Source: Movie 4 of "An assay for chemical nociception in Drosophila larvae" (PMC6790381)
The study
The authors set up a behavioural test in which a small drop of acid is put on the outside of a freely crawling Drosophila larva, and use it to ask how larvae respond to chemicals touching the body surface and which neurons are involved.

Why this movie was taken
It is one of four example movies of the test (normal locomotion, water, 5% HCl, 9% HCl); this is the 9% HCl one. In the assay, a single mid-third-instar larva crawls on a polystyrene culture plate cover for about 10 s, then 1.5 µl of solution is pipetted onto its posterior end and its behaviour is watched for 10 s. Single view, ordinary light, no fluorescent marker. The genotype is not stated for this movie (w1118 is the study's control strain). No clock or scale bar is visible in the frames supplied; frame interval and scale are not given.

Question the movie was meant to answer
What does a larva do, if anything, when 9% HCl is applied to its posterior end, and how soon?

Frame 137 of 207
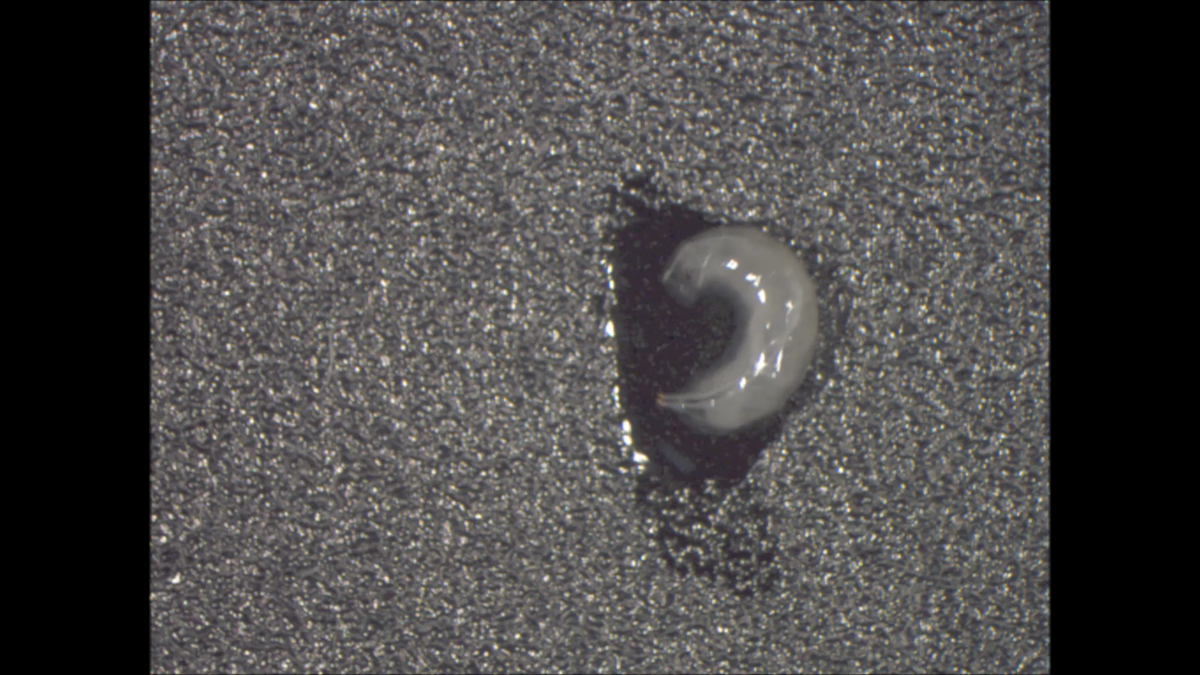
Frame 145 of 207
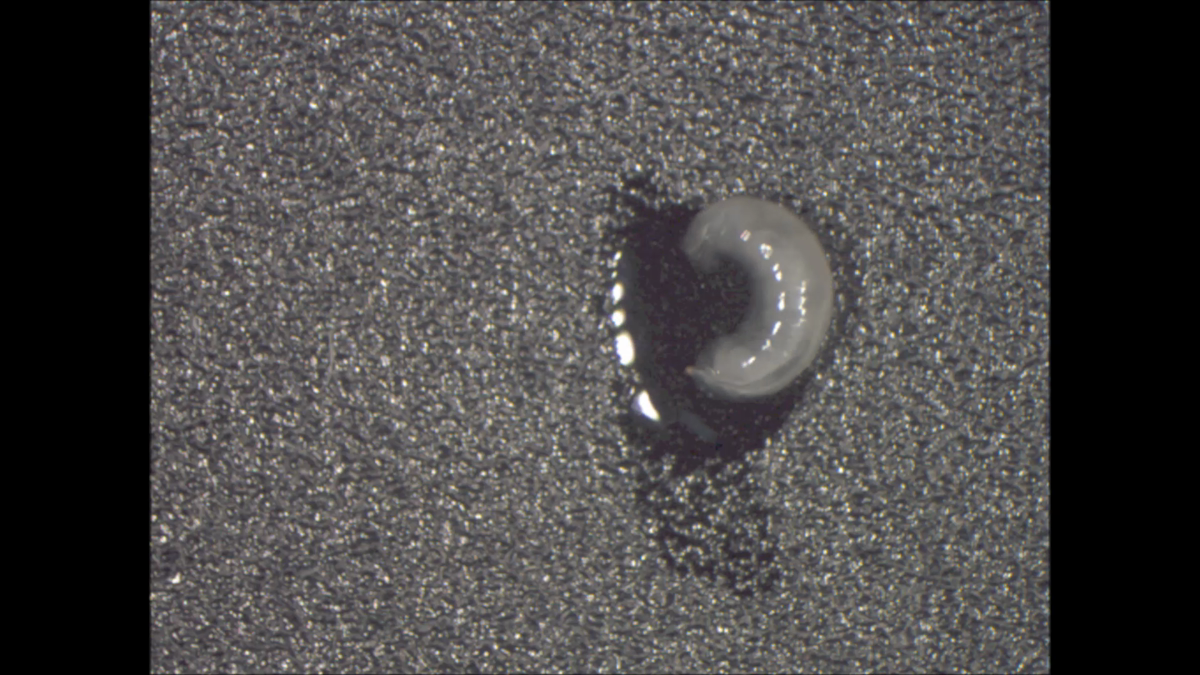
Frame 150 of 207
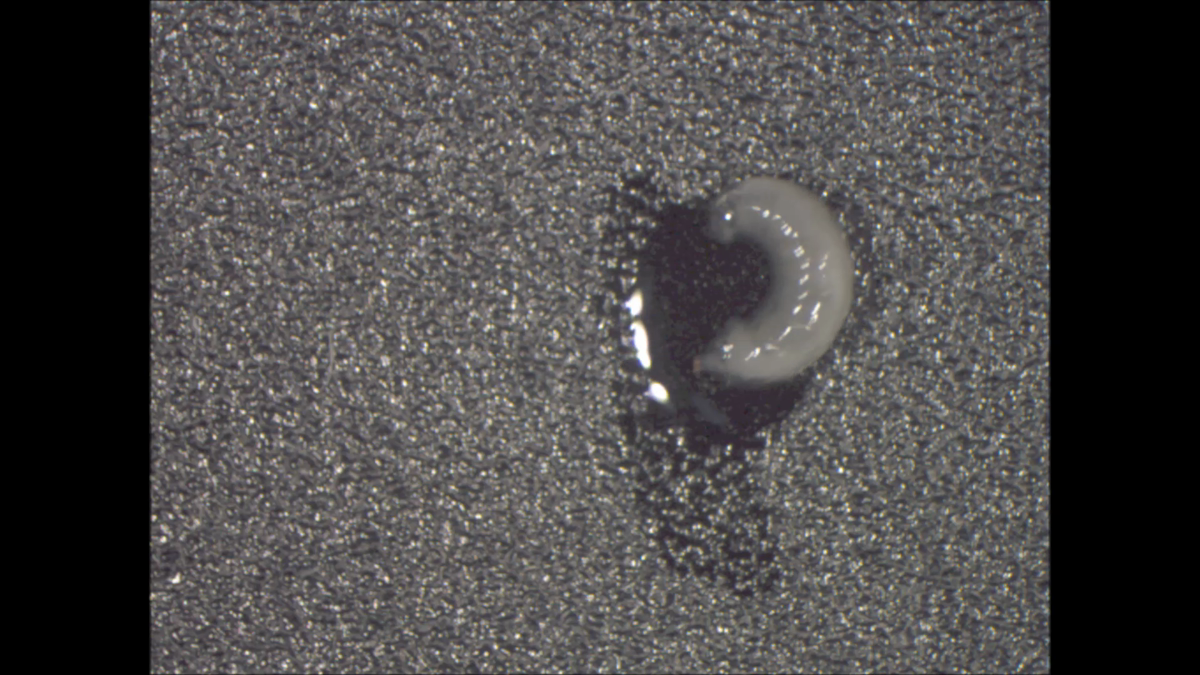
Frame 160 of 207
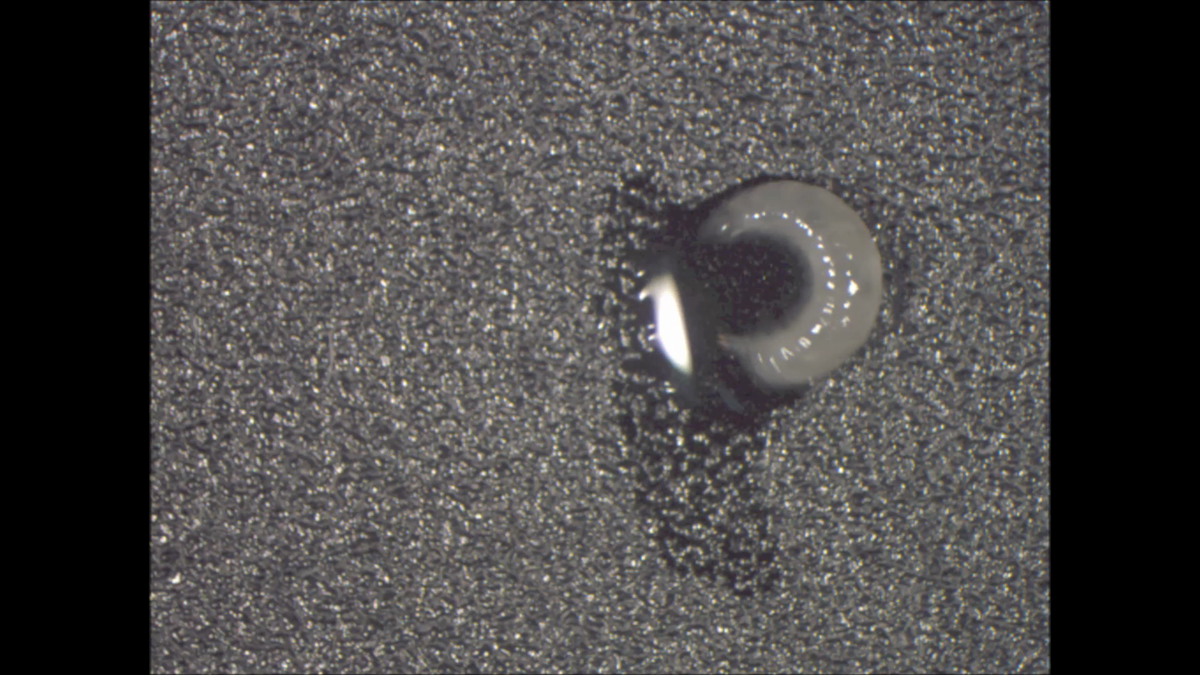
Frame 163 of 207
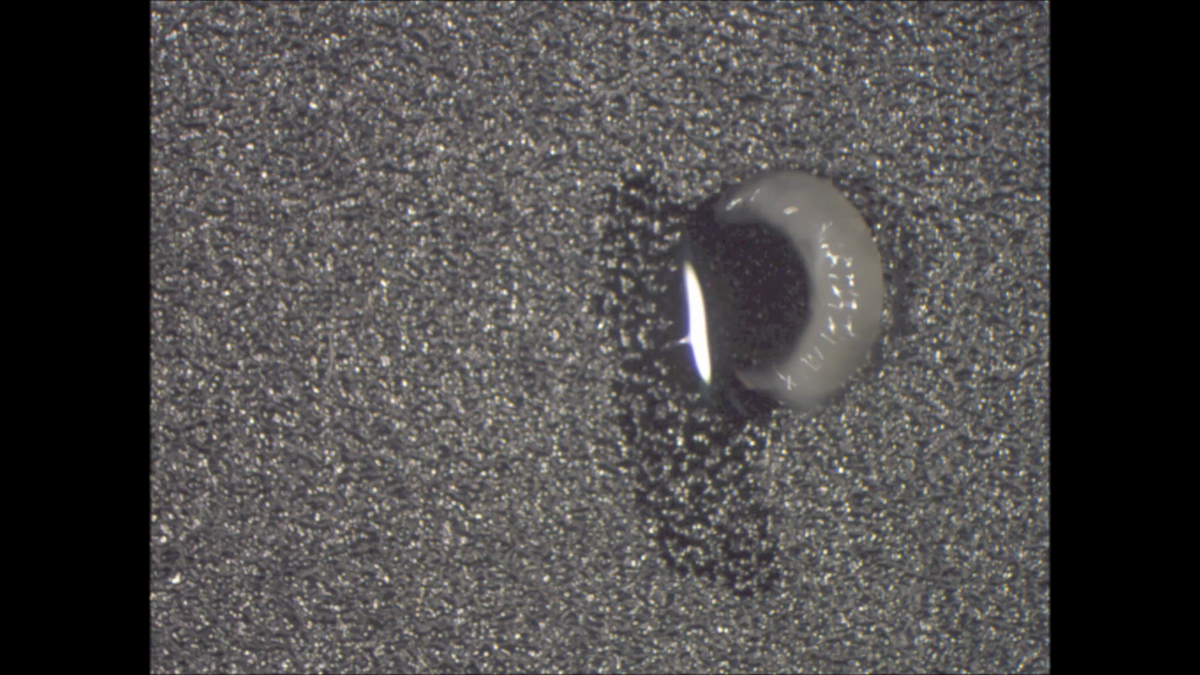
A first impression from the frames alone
The C-bend opens once per turn at the same roll phase. The bend is widest near frames 129-130, 163-165 and 192-195, each time just before or as the probable tracheae return on the concave side. Each time the exposed cuticle carries short segmental glints or wrinkles, so roughly the same side probably faces up. A uniform contraction wave would hold curvature constant. Three matched openings, about 30-34 frames apart, suggest that muscle groups at different circumferential positions bend the body unequally, or that one part of the cycle gets weaker drive. The smaller loosenings near frames 178 and 206 could be a second weaker phase. Drag from the drop or contact of a particular body surface with the plate could also produce a phase-locked change.

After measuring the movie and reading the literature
Rolling larva's bend loosens at one roll phase
In one acid-touched fly larva the C-shaped body opened in all three complete cycles of its sideways roll, each time with about the same side of the body facing up, and two of three openings in a second larva came at a similar phase; what causes it was not tested.

Three tests that the cause would need cannot be run here: muscle imaging, rolling without a drop, and rolling in the opposite direction. What follows is about shape only, in two larvae.

A larva escaping acid curls into a C and rolls sideways. Rolling is usually defined as rotation while the C is maintained. The first reader saw the C open once per turn. Midline curvature falls to 96, 97 and 85 degrees per 200 px at frames 130, 164 and 193-195, between bends of 131-181 degrees. The body's longest dimension grows by about 40-50 px at constant width. This is real uncurling, since tilting a C out of the image plane could only shorten its projected chord.

In 3 of 3 cases the opening comes with about the same surface up. With glare masked, the skin pattern at frame 130 best matches 164, and 164 best matches 192. The tracheae, which mark the dorsal side, reach the convex edge about 12, 11 and 8 frames after the openings. Curvatures at matched orientation correlate at 0.63 after detrending, and the correlation reverses when the match is displaced by 8-10 frames. Surrogates with the same spectrum reach this in 1.8% of trials. That is supportive but modest, and wrinkles during opening may help the skin match.

A smaller loosening occurs about half a turn away in 3 of 3 turns, 12-22 degrees deep against 36-65 for the large one. "Once per turn" is therefore incomplete.

The second larva gives partial support. In 5% HCl, openings at frames 159 and 186 come shortly before the tracheae reach the convex side, but the second is shallow, and a third at frame 204 is at the opposite phase, just before a flip. Matched curvatures correlate at 0.81 over ten hand-picked pairs. The water and crawling movies show no roll.

I infer that the dorsal side is roughly inside the C at the large opening. Published muscle imaging shows a circumferential wave with few dorsal muscles and a midline crossing, so weaker drive near the midlines is a candidate. It is untested. Uneven passive stiffness or surface contact would look the same, and drop drag is not excluded: curvature falls with speed (r -0.50), and the body slips.

The source paper scores only whether and when rolling occurs. Burgos 2018 plotted curvature during first rolls without tying it, in the text read, to body orientation. Cooney 2023 could not be opened. I found no printed report, on a limited search.

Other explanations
1. Passive anisotropy or contact of a particular surface: folds, gut, tracheae, denticle belts. Also phase-locked; not separable here. Slip is real: 85-112 px travel per turn against a 217 px circumference. About 25%.

2. Drop drag or surface tension. For: curvature falls as speed rises (r -0.50), and both rolling larvae sit in liquid. Against as sole cause: openings follow cuticle orientation while the wet outline changes each turn. Not excluded; no dry roll. About 20%.

3. Chance or a separate rhythm near roll rate. For: only three openings and two intervals, and the surrogate p is 0.018, not tiny. Against: the interval shortens together with the turn. About 15%.

4. Projection or segmentation artefact. Under 5%.

5. Fatigue or damage. Explains the slow decline (linear R2 0.38), not the periodic part.

The shares of 1 and the 35% for muscle drive together make the 60% body-side-dependent cause.

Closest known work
PMC13615696 (He, Borjon, Tracey 2026; opened): muscle calcium over normalised roll phase; four co-active groups, fewest dorsally, C-bend usually beginning ventrally. Same: uneven recruitment by body side. Left as new: outward bend depth against roll phase over consecutive turns, not reported in the passages read.

PMC5869015 (Burgos 2018; opened): curvature kymographs of the inner C-bend in the first roll, with low- and high-curvature moments marked. Same: curvature varies during a roll. Differs: pooled high/low, not tied in the text to which surface is up or to repeated turns; its figure not viewed.

PMC11357356 (Zhu 2024; opened): rolling defined as rotation while a C-shape is maintained.

Not readable: Cooney 2023 (PMC10743538) and Liang 2025 (not found; cited in PMC13615696). Both study rolling mechanics or muscles and could contain this.

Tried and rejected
Early segmentation failed. A weakly cleaned midline made a false opening at f140-145. Stepwise rotation tracking summed to only 126 deg over about three turns because glare is fixed, so it was not used for phase. Movie 3 texture matches are weaker (best matches 0.57-0.91) and late frames match broadly; the 10 pairs used in a check were hand-selected from a check as the clean ones, so p 0.034 is optimistic. Water-movie segmentation covered only about half the body; values not used. Crawling shows deep head turns but no roll.

